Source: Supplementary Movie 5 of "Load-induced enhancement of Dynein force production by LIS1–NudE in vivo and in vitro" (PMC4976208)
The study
The authors use a stationary optical trap (a focused laser) to oppose the motion of single lipid droplets in living COS1 cells. Droplets are carried along microtubules by kinesin-1 towards plus ends and by dynein towards minus ends. The authors ask how droplets respond to this opposing load and which motor regulators matter.

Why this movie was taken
It is one of several example recordings of a trapped droplet, apparently in an untreated cell (knockdown movies are captioned separately). It is a single-panel, label-free differential interference contrast (DIC) view; there is no fluorescent marker. Droplets appear with a light side and a dark side. The words "Plus Ends" mark the side towards microtubule plus ends, generally the cell periphery; minus ends lie towards the cell centre. A printed clock runs from 17:52:27.25 to 17:53:04.72, about 37 s, roughly 0.1 s per frame. Scale bar 1 µm. Thin white lines and other text may be overlaid; the paper does not explain the lines.

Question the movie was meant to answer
How does a droplet held by the trap move over time, and in which direction relative to the microtubule ends?

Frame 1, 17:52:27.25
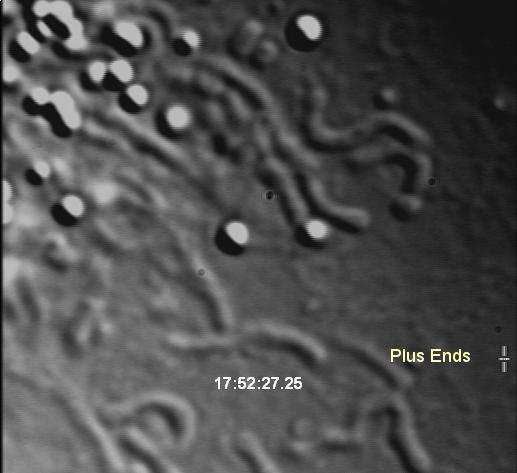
Lipid droplets in this COS1 cell are cargo that opposing motors can haul along microtubules: kinesin-1 toward the plus ends at the periphery, dynein toward the minus ends near the cell centre. Each droplet is a neutral-lipid core wrapped in a phospholipid monolayer, to which motors attach through adaptors and regulators. The oily core refracts light much more strongly than cytoplasm, which gives the droplets their hard light-and-dark relief and also lets a focused laser grip them. The trap acts roughly like a spring, pulling harder as motors drag the droplet from its centre, so it probes whether the motors stall, let go, persist or reverse under load.

At this moment droplets crowd the thicker, organelle-rich cytoplasm on the side away from "Plus Ends", while a few sit singly in the thinner cytoplasm further out. That inward bias would fit dynein-driven gathering, but one frame cannot show it. The long, bending tubules among them are most likely mitochondria, many stretching outward, probably along the microtubule array, which is itself not resolved here. An isolated droplet would be the easiest to trap, but neither the trapped droplet nor any motor activity can be identified until something moves.

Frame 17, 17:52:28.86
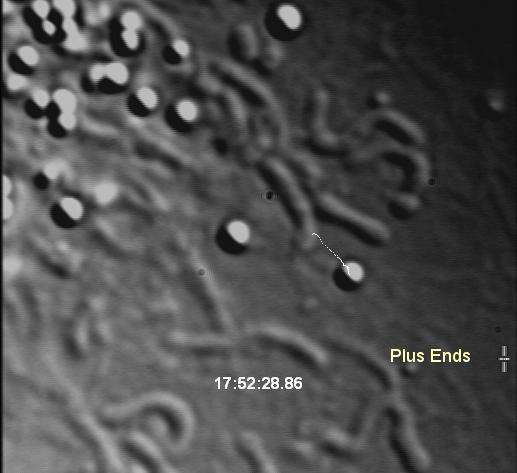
A lone droplet at the outer edge of the organelle-rich zone ran toward the plus ends, as expected if kinesin-1 was driving it along a microtubule. The white line traces its nearly straight path of about 2 µm (taking the bar's height as 1 µm) in 1.6 s. A run this directed is too fast for diffusion, and the still isolated droplet nearby argues against stage or whole-cell drift.

The droplet went fastest before about 28.1 s, then slowed without reversing. The trap may be adding load, but crowding or fewer engaged motors would also slow it. Such a long run also suggests that the trap was not holding it firmly throughout, although laser pulling could contribute.

The adjacent mitochondrion's tip also advanced outward, perhaps by its own motors or movement of a shared microtubule. Meanwhile, the large peripheral droplet nearest the upper mitochondria shifted roughly inward, consistent with dynein, so plus-end motion is not cell-wide.

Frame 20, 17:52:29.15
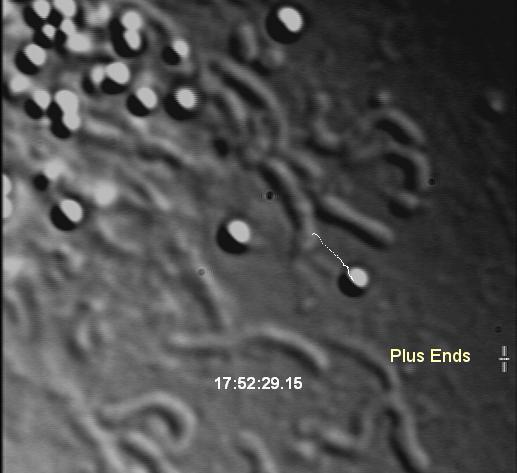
The tracked droplet is still travelling toward the plus ends, so its earlier slowing was a change of pace, not a stall. It covers roughly 0.3 µm in 0.3 s, near 1 µm/s, much the same pace as over the half second before and about half its initial speed of nearly 2 µm/s. That persistence fits kinesin-1 still engaged, perhaps with fewer motors pulling or more drag than at the start. A firmly holding trap should resist more with every step outward, so the steady speed weakens the idea that growing trap load caused the slowdown, although the trap's position is not visible. The neighbouring mitochondrion's tip also edges outward.

In the inner cluster, a large droplet at the edge nearest the mitochondria jumps about 0.4 µm sideways to the outward axis, mostly within 0.1 s. That is fast for steady motor stepping; release of a tether or a snapping microtubule is a possible cause. Another droplet deeper in the cluster shifts more gradually, while the isolated droplet stays put, so these are local movements, not flow of the whole cytoplasm.

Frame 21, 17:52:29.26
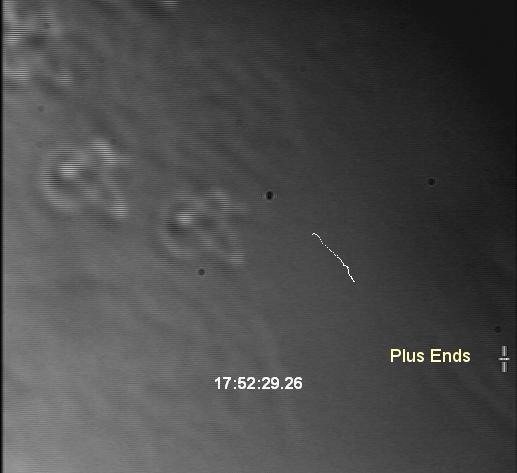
The state of the droplet's motors cannot be read at this instant, because all droplets and mitochondria lose their sharp outlines together within about 0.1 s. No cellular process could dissolve or move every organelle that fast. Dark specks in the optics stay sharp and in place, so the specimen has moved or gone out of focus relative to the microscope. Two faint ringed patterns lie apart by nearly the same distance and direction as the two isolated droplets, but several micrometres away from where those were. They are most likely those droplets, carried along with the cell and blurred during exposure, not new structures.

The droplet's track gains no length, but that is not evidence of a stall, since no sharp droplet is left to follow. Its last visible state was a kinesin-like run toward the plus ends. If the specimen is being moved to bring the droplet to a stationary trap, that run was unloaded, and its earlier slowing would more likely reflect crowding or motor turnover. Where the droplet settles, and which way it then moves, will test this.

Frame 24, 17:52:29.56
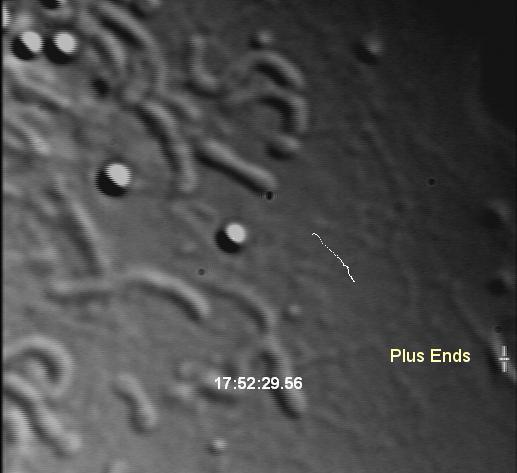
The droplets and mitochondria are still there, and over these 0.4 s the cell as a whole was carried about 5 µm past the optics. The two isolated droplets smear into matching streaks that shorten together, and mitochondria across the cell are displaced by the same amount, so the bulk movement is rigid; independent hauling by kinesin or dynein would not match them like this. Dark specks in the optics stayed put, which points to a stage move, probably to bring a chosen droplet to the stationary trap. In later work on lipid droplets in these cells, a motorised stage was used to place the trap on linearly moving droplets [PMC6335402].

The outer of the two is probably the droplet tracked earlier. It now lies far from the end of its white line, toward the cell centre, but this gap of several micrometres is not a dynein-driven reversal, because the line did not move with the cell. Relative to the other isolated droplet and the mitochondria it has in fact ended about 0.5 µm further out. At roughly 1 µm/s that fits its kinesin-like run continuing during the move, although being drawn into the trap could do the same. Its motion from here on is the useful test of its motors under load.

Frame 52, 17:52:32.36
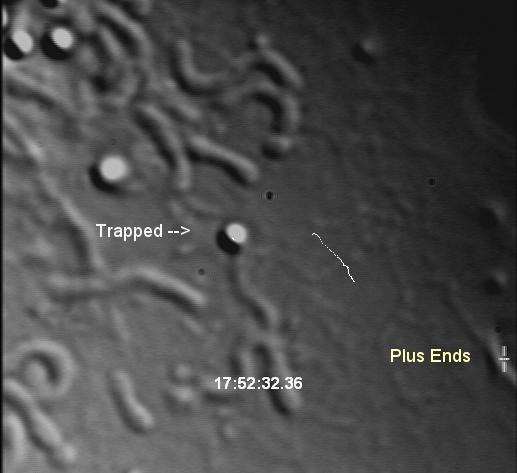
The trap now appears to hold the droplet: labelled "Trapped", it barely leaves its position for about 2.8 s, and its new track is only a dot. Nearby droplets and peripheral structures meanwhile shift unevenly, mostly inward, by about 0.2–0.3 µm. A droplet that stays fixed while its surroundings move is anchored by something outside the cell, as a stationary trap would do. The earlier outward run therefore most likely preceded trapping, and its slowing should not be blamed on trap load.

The droplet's stillness does not show that kinesin-1 has stalled: its motors could be engaged but unable to advance, balanced against dynein, or detached.

Organelle traffic continues around it. A nearby rod-like mitochondrion retracts inward farther than its surroundings, possibly by dynein. The inner end of a thin tubule, perhaps ER or a narrow mitochondrion, swings up to meet the trapped droplet by about 31.5. That could be a real contact, a shared microtubule or simple overlap.

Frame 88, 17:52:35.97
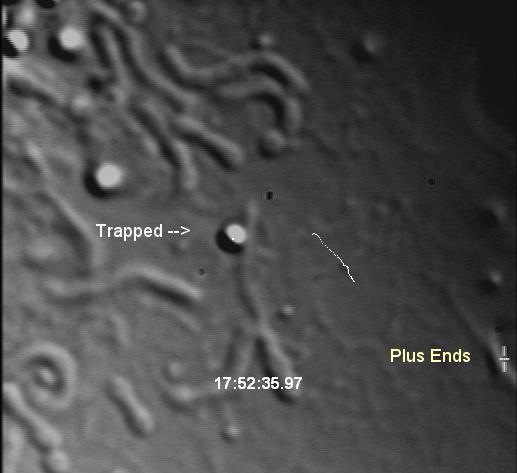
The trap still holds the droplet: over these 3.6 s it makes no resolvable step toward either microtubule end. The large untrapped droplet deeper in the cell shifts by about 0.2–0.3 µm, so the cytoplasm remains mobile while the trapped droplet does not. As before, this cannot distinguish stalled, balanced or detached motors.

The thin tubule that had reached the droplet now slides past it. Its tip emerges beyond the droplet from about 34.8 and ends roughly 1.5 µm past its centre, while the tubule straightens and its fork shifts the same way by less. Motor pulling on a thin membrane or mitochondrial extension is plausible, but straightening supplies some of the reach. Because the droplet is not carried along, a firm link strong enough to overcome the trap is unlikely; overlap or sliding contact fits better.

The rod-like mitochondrion retracts a further 0.8 µm or so inward, mostly late, showing that organelle movement continues around the held cargo.

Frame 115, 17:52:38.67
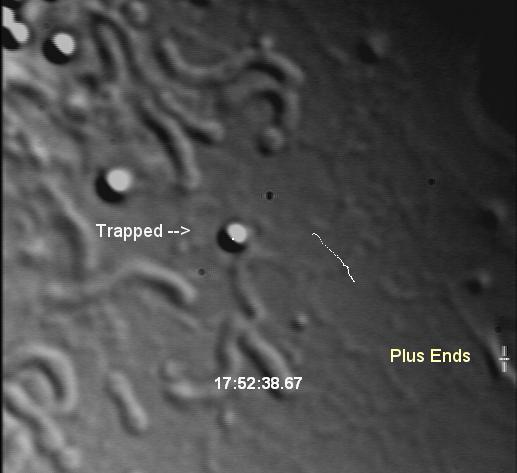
The trap still holds the droplet within its resolution while organelles around it travel in different directions, so transport in this region has not shut down. This is still no evidence of stall rather than balance or detachment.

The thin tubule withdraws from beyond the droplet: its tip shortens after about 37.3 and is no longer seen past the droplet by 38.3. The droplet is not pulled along, supporting overlap or loose sliding contact. The tubule's other end and the fork also come apart as the fork shifts inward, so the apparent junction may have been two crossing organelles; fission is less certain.

A mitochondrial tip above the droplet retracts inward by roughly 1.2 µm, fairly gradually, and a peripheral droplet moves inward about 0.6 µm, mostly early. Dynein could drive both, though tension could retract the mitochondrion. Conversely, the large untrapped droplet drifts outward about 0.4 µm, mostly late, and a small vesicle beside the tubule jumps outward about 0.6 µm in the last 0.4 s, a speed compatible with kinesin transport.

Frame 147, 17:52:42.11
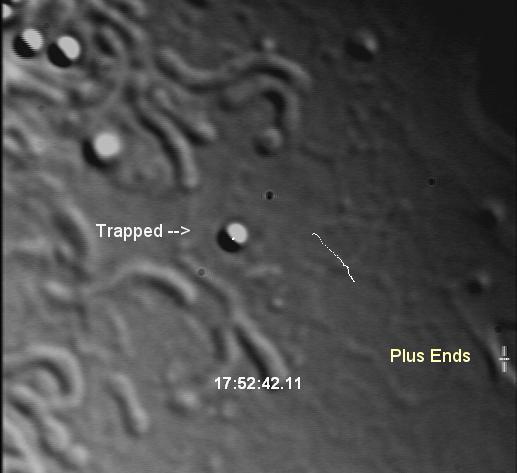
The trap continues to hold the droplet without a resolvable step, while untrapped cargo around it moves both ways, so microtubule transport nearby is still working. The small vesicle that had jumped outward now reverses, moving roughly 1 µm inward, mostly between 40.5 and 41.6, as expected if dynein took over from kinesin. The large untrapped droplet also reverses its outward drift: it moves about 0.8 µm inward by 40.0, nearly pauses for a second, then shifts further, more sideways. Dynein-driven movement with an interruption fits, but a flexing microtubule could also carry it.

Deeper in the cell, one clustered droplet jumps outward about 0.7 µm between 40.0 and 40.5, then slides back almost to its start. Such recoil suggests an elastic tether or a bending track as readily as motor switching.

The thin tubule curls away from the trapped droplet and loses contrast. A thin strand now links the fork's outer arm visually to the arched mitochondrion, but contact, fusion and overlap are indistinguishable here.

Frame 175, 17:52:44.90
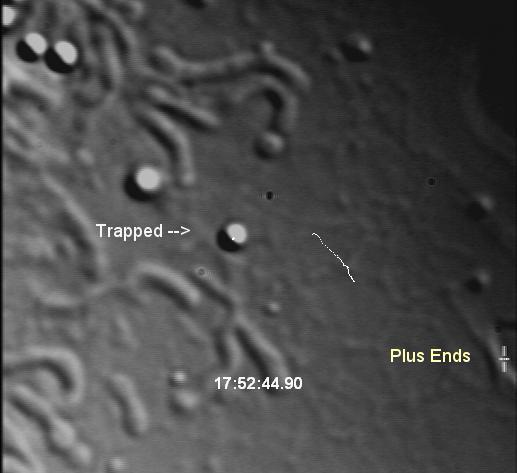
The large untrapped droplet reverses again and makes a sustained run toward the plus ends, most likely because kinesin-1 has taken over from dynein. It covers roughly 2 µm in 2.8 s, holding about 0.8–1 µm/s until 44.0, then slowing to less than half that as it nears a mitochondrial tip. Crowding there or loss of engaged motors could explain the slowing. The run is long and steady enough to favour motor stepping over the flexing microtubule I considered for its inward movement. It also passes nearer the trapped droplet, but they remain about 4 µm apart, too far for direct trap attraction to be likely.

The trapped droplet still makes no resolvable step, so the contrast fits trap restraint rather than a local transport failure; its own motor state remains hidden.

A peripheral droplet shifts about 0.5 µm inward, whereas a clustered droplet deep in the cell drifts slightly, then snaps back about 0.5 µm after 44.4, again resembling elastic recoil.

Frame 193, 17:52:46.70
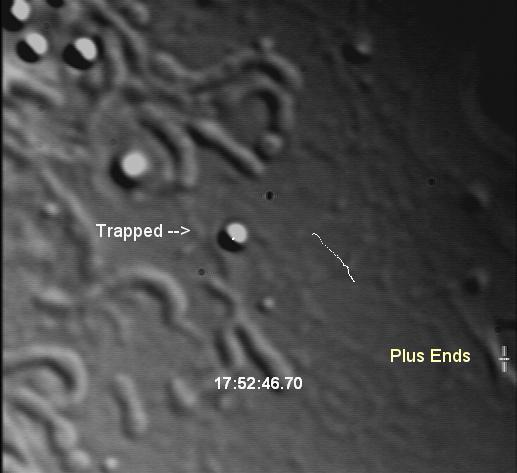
A mitochondrion and the large untrapped droplet, close neighbours, now move in opposite directions, so kinesin and dynein are probably both working within a few micrometres of the held cargo. The rod-shaped mitochondrion advances outward, its tip covering about 2.3 µm in 1.8 s, fastest from 45.2 to 45.8 at roughly 2 µm/s. Its rear end follows, so it is hauled as a whole rather than merely stretched, as expected from kinesin-1.

The large droplet gains another 0.3 µm outward, pauses near the bent mitochondrion's tip until 45.5, then reverses about 1 µm inward, quickly at first. Meeting that obstacle may have let dynein take over, although elastic rebound could explain the fast start. A faint tubule becomes visible between them, either drawn along or previously hidden.

A clustered droplet slides outward steadily by about 0.7 µm while its neighbour stays put, favouring motor transport over flow. The trapped droplet still makes no resolvable step, so its motor state remains unknown.

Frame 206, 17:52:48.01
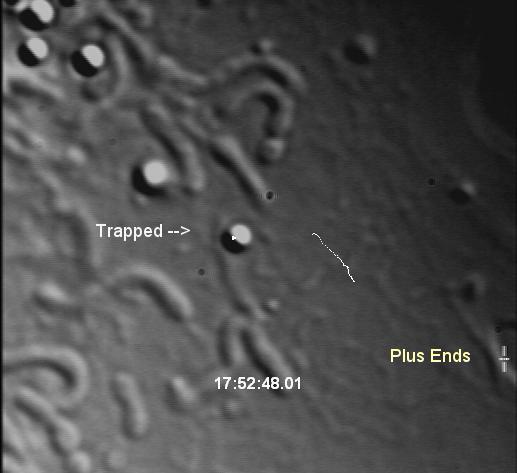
The trapped droplet now starts to work against the trap, first one way and then the other. At about 47.0 it slips about 0.1 µm toward the minus ends and lingers there for roughly half a second. It then drifts back and, from 47.6 to 48.0, moves on past its resting position to about 0.15 µm on the plus-end side, where it stays. A short dynein pull that failed, followed by kinesin-1 gaining ground, is the likeliest reading. Having stayed out rather than springing back, the plus-end motors may be sustaining load, though 0.2–0.4 s is too brief to call this a stall.

A wholesale cell shift is unlikely, because nearby structures hold still at both moments and one peripheral droplet moves about 0.5 µm inward. Local drag is harder to exclude: the large untrapped droplet reverses again, running about 0.9 µm outward at a steady 0.7 µm/s or so, a clustered droplet moves 0.4 µm outward, and the rod-shaped mitochondrion keeps advancing. The thin tubule also loses its curl, and a faint strand runs from the fork up to the trapped droplet by 47.6, just before the outward move. A tug through that strand is possible, but the droplet's mostly sideways path relative to it makes this less likely.

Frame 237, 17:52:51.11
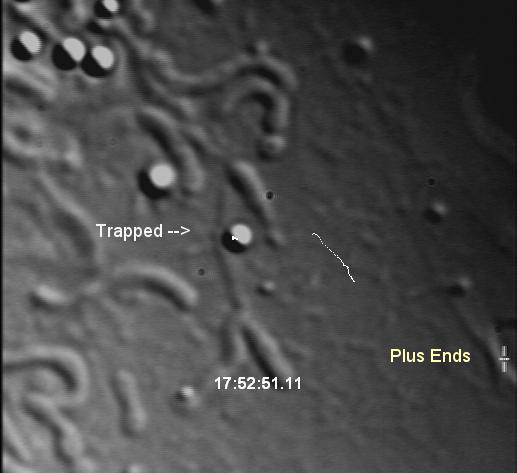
The trapped droplet keeps the ground it gained: for about 3 s it stays near its displaced position, neither springing back nor clearly advancing. That makes a sustained, stall-like hold by kinesin-1 more plausible than my last note could claim, although mechanical restraint could also hold so small an offset.

The thin strand now straightens inward past the droplet, clear by 49.5, without dragging it, which further weakens a tug as the cause of the earlier step. The rod-shaped mitochondrion also slides outward past it, its tip gaining about 1.6 µm, so transport continues right beside the held cargo.

Deeper in the cell, one clustered droplet runs about 2 µm outward at roughly 0.65 µm/s, probably on kinesin-1, and comes up against a neighbour. A peripheral droplet moves about 1.3 µm inward and sideways, mostly before 49.5, then pauses, as dynein could produce. The large untrapped droplet stops its run beside the bent mitochondrion, again suggesting an obstacle there.

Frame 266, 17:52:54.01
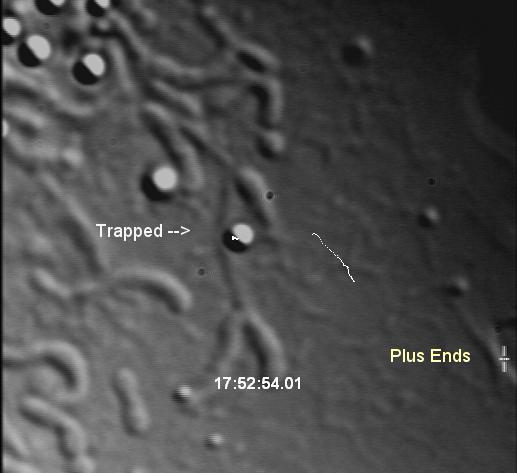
The trapped droplet still keeps its small plus-end displacement, about 6 s after its step. In purified systems a single kinesin-1 lets go after about 1.5 s of stalling on average [PMC13384491]. If motors are sustaining this hold, several probably share or exchange the load, but mechanical restraint could look the same.

Deep in the cell, the clustered droplet that had run outward into a neighbour now reverses and backs about 1.3 µm inward, mostly before 52.1. Dynein probably took over, and the clean separation shows the two had not fused. The large untrapped droplet stays parked beside its mitochondrion, so pausing does not require a trap.

Mitochondria keep remodelling: from about 52.6 the small knob on the crest of the arched one moves some 2.5 µm inward and sideways, drawing out a thin branch about 1.6 µm long by 54.0, while the crest retreats the same way. Because the knob leads and stays visible throughout, pulling at its tip by motors or an attached organelle fits better than a tubule coming into focus. The rod-shaped mitochondrion's outward advance has stopped, and a thin strand now runs up to its inner end, perhaps a connection or only overlap.

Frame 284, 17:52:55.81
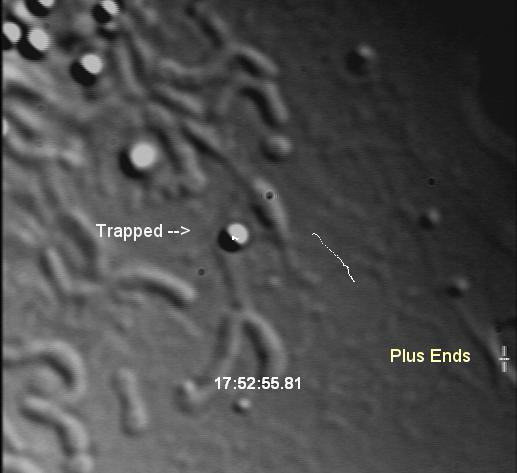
The trapped droplet has lost its plus-end ground: at about 54.1, within a single 0.1 s interval, it snaps about 0.15 µm inward, and then stays there. Such an abrupt return to its original held position, after a hold of about 6 s, fits kinesin-1 letting go and the trap pulling the droplet back. Dynein could have helped, but the droplet shows no continued travel toward the minus ends. The return also weakens fixed mechanical restraint as the reason for the hold, and the thin strand beside the droplet remains in place, although release of an unseen tether could look similar.

The large untrapped droplet also turns inward, covering about 1.2 µm. It starts slowly, moves fastest from about 54.6 to 55.2, then slows, as expected if dynein became dominant; its main run follows the trapped droplet's return, so one common jolt is unlikely. The rod-shaped mitochondrion resumes its outward advance by nearly 1 µm, drawing out a thin strand behind it, so plus-end transport continues beside the trap.

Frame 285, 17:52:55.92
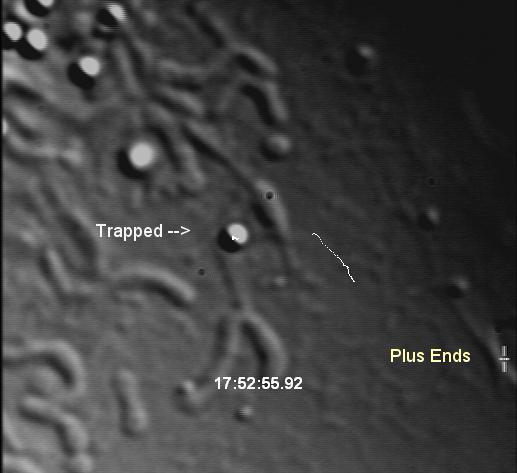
The trapped droplet stays where it returned, with no resolvable step either way in about 0.1 s. That is too short to tell whether kinesin-1 has detached, is re-engaging, or is balanced against dynein. It gives no sign of the continued inward travel that would point to dynein having taken over.

The large untrapped droplet barely moves, consistent with the slowing already seen in its inward run. A clustered droplet deep in the cell and a small vesicle beyond the fork each shift roughly outward by about 0.3 µm. At nearly 3 µm/s, this is fast for steady stepping by kinesin-1, so elastic recoil or a flexing microtubule is at least as plausible as a motor run, and a single interval cannot decide. Their stationary neighbours show that these are local movements.

Illumination dims across the whole field, so the fading of faint peripheral structures is not evidence of retraction.

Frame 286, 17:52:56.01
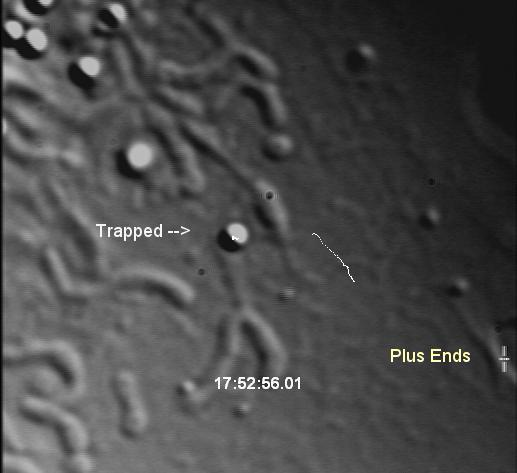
The trapped droplet stays at its returned position for another 0.1 s, so its motors show neither a renewed kinesin-1 pull against the trap nor a dynein-driven run. The large untrapped droplet barely shifts inward, by no more than about 0.05 µm, which suggests that its minus-end run is still slow or paused.

The clearest movement is a small vesicle between the fork and the rod-shaped mitochondrion's trailing strand, which appears to jump about 0.5 µm outward. That implies roughly 5 µm/s, well above the usual speed of kinesin-1, so release of a tether or a whipping microtubule is more likely than steady stepping, if this is the same vesicle. The held droplet and the fork stay put, so the jump is local.

As illumination recovers, the thin cell margin and peripheral structures are visible again, confirming that their fading was not retraction.

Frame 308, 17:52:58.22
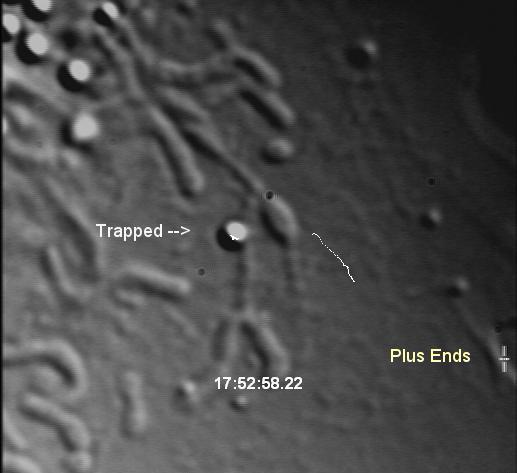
The trapped droplet now makes a clear but failed excursion toward the minus ends. From about 56.3 it moves some 0.15 µm inward within half a second, creeps on to about 0.2 µm by 57.8, then drops more than half the way back within 0.1 s at 58.0. A pull by dynein against the trap, held for about 1.5 s and ended by detachment, is the likeliest reading. The thin strand crosses to the droplet's outer side meanwhile, and could have nudged it in passing. However, it stays there when the droplet falls back, so it was probably not what held the droplet displaced.

The large untrapped droplet makes a sustained minus-end run, most likely driven by dynein. It hesitates until about 56.4, then covers some 2.3 µm, fastest at first and near 1–1.2 µm/s afterwards. That length and steadiness favour motor stepping over recoil. A clustered droplet also drifts about 0.4 µm inward.

Plus-end transport continues nearby: the rod-shaped mitochondrion's tip gains about 0.4 µm as its body shortens and thickens, suggesting relaxing tension. The small vesicle jumps to and fro, so its earlier outward jump was probably not a directed run.

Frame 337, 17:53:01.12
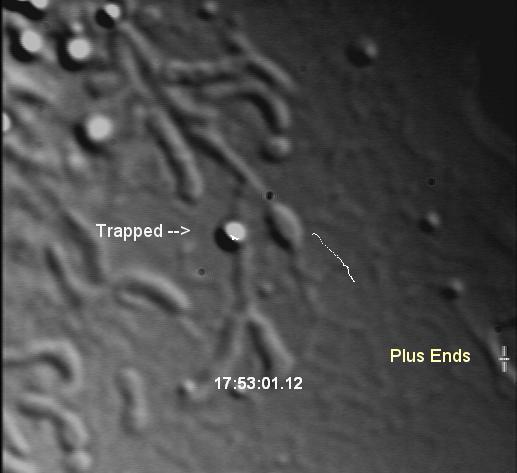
The trapped droplet finishes its return and rests near its held position until about 60.6, then shifts about 0.1 µm toward the minus ends by 53:01.0 and is still displaced at 53:01.12. The step is small but stands clear of the droplet's jitter. It may be another dynein pull against the trap, weaker so far than the one before. There is no move toward the plus ends in these 2.9 s, so kinesin-1 has not visibly regained ground.

The untrapped large droplet ends its minus-end run and reverses. It slows inward over another 0.4 µm or so, almost stops between 59.2 and 59.7, then moves outward nearly 1 µm, with over half of that in the last 0.5 s at about 1 µm/s. Kinesin-1 probably took over from dynein. Its relief blurs around the turnaround and sharpens again late, so it probably also moved in depth, and in-plane distances may understate its path.

A clustered droplet nearby meanwhile shifts about 0.9 µm sideways and inward, mostly after 59.7. Beside the trap, the rod-shaped mitochondrion creeps about 0.2 µm outward, and another, further inward, bows into an arch, as local pushing or pulling could cause.

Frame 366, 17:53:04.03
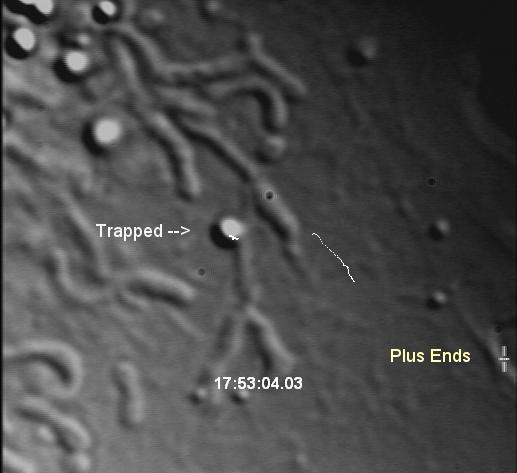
The trapped droplet slips back from its last small inward shift to its resting position by 53:02.3, then tries again. From about 03.1 it moves 0.11 µm toward the minus ends within 0.2 s, holds near 0.13 µm, and from 03.6 advances further, to about 0.27 µm by 04.03. This is the furthest it has been from its held position, and it has not fallen back. The fork, the mitochondria inward of it and the large untrapped droplet barely move meanwhile, so the motion is local. Dynein gaining ground against the trap is the likeliest reading, perhaps as kinesin-1 is now disengaged or losing the contest. Whether dynein can keep this position cannot yet be told, and a tug from an unseen tether remains possible.

The large untrapped droplet's outward run fades by about 02.5 after only another 0.35 µm. Further out, two peripheral droplets move in opposite directions: one jumps about 0.6 µm inward by 01.62, the other drifts about 0.5 µm outward by 02.53, so motors probably act on each cargo separately. The bulging mitochondrion beside the trap slims and lengthens again, mainly inward, suggesting renewed pulling or redistributed contents.

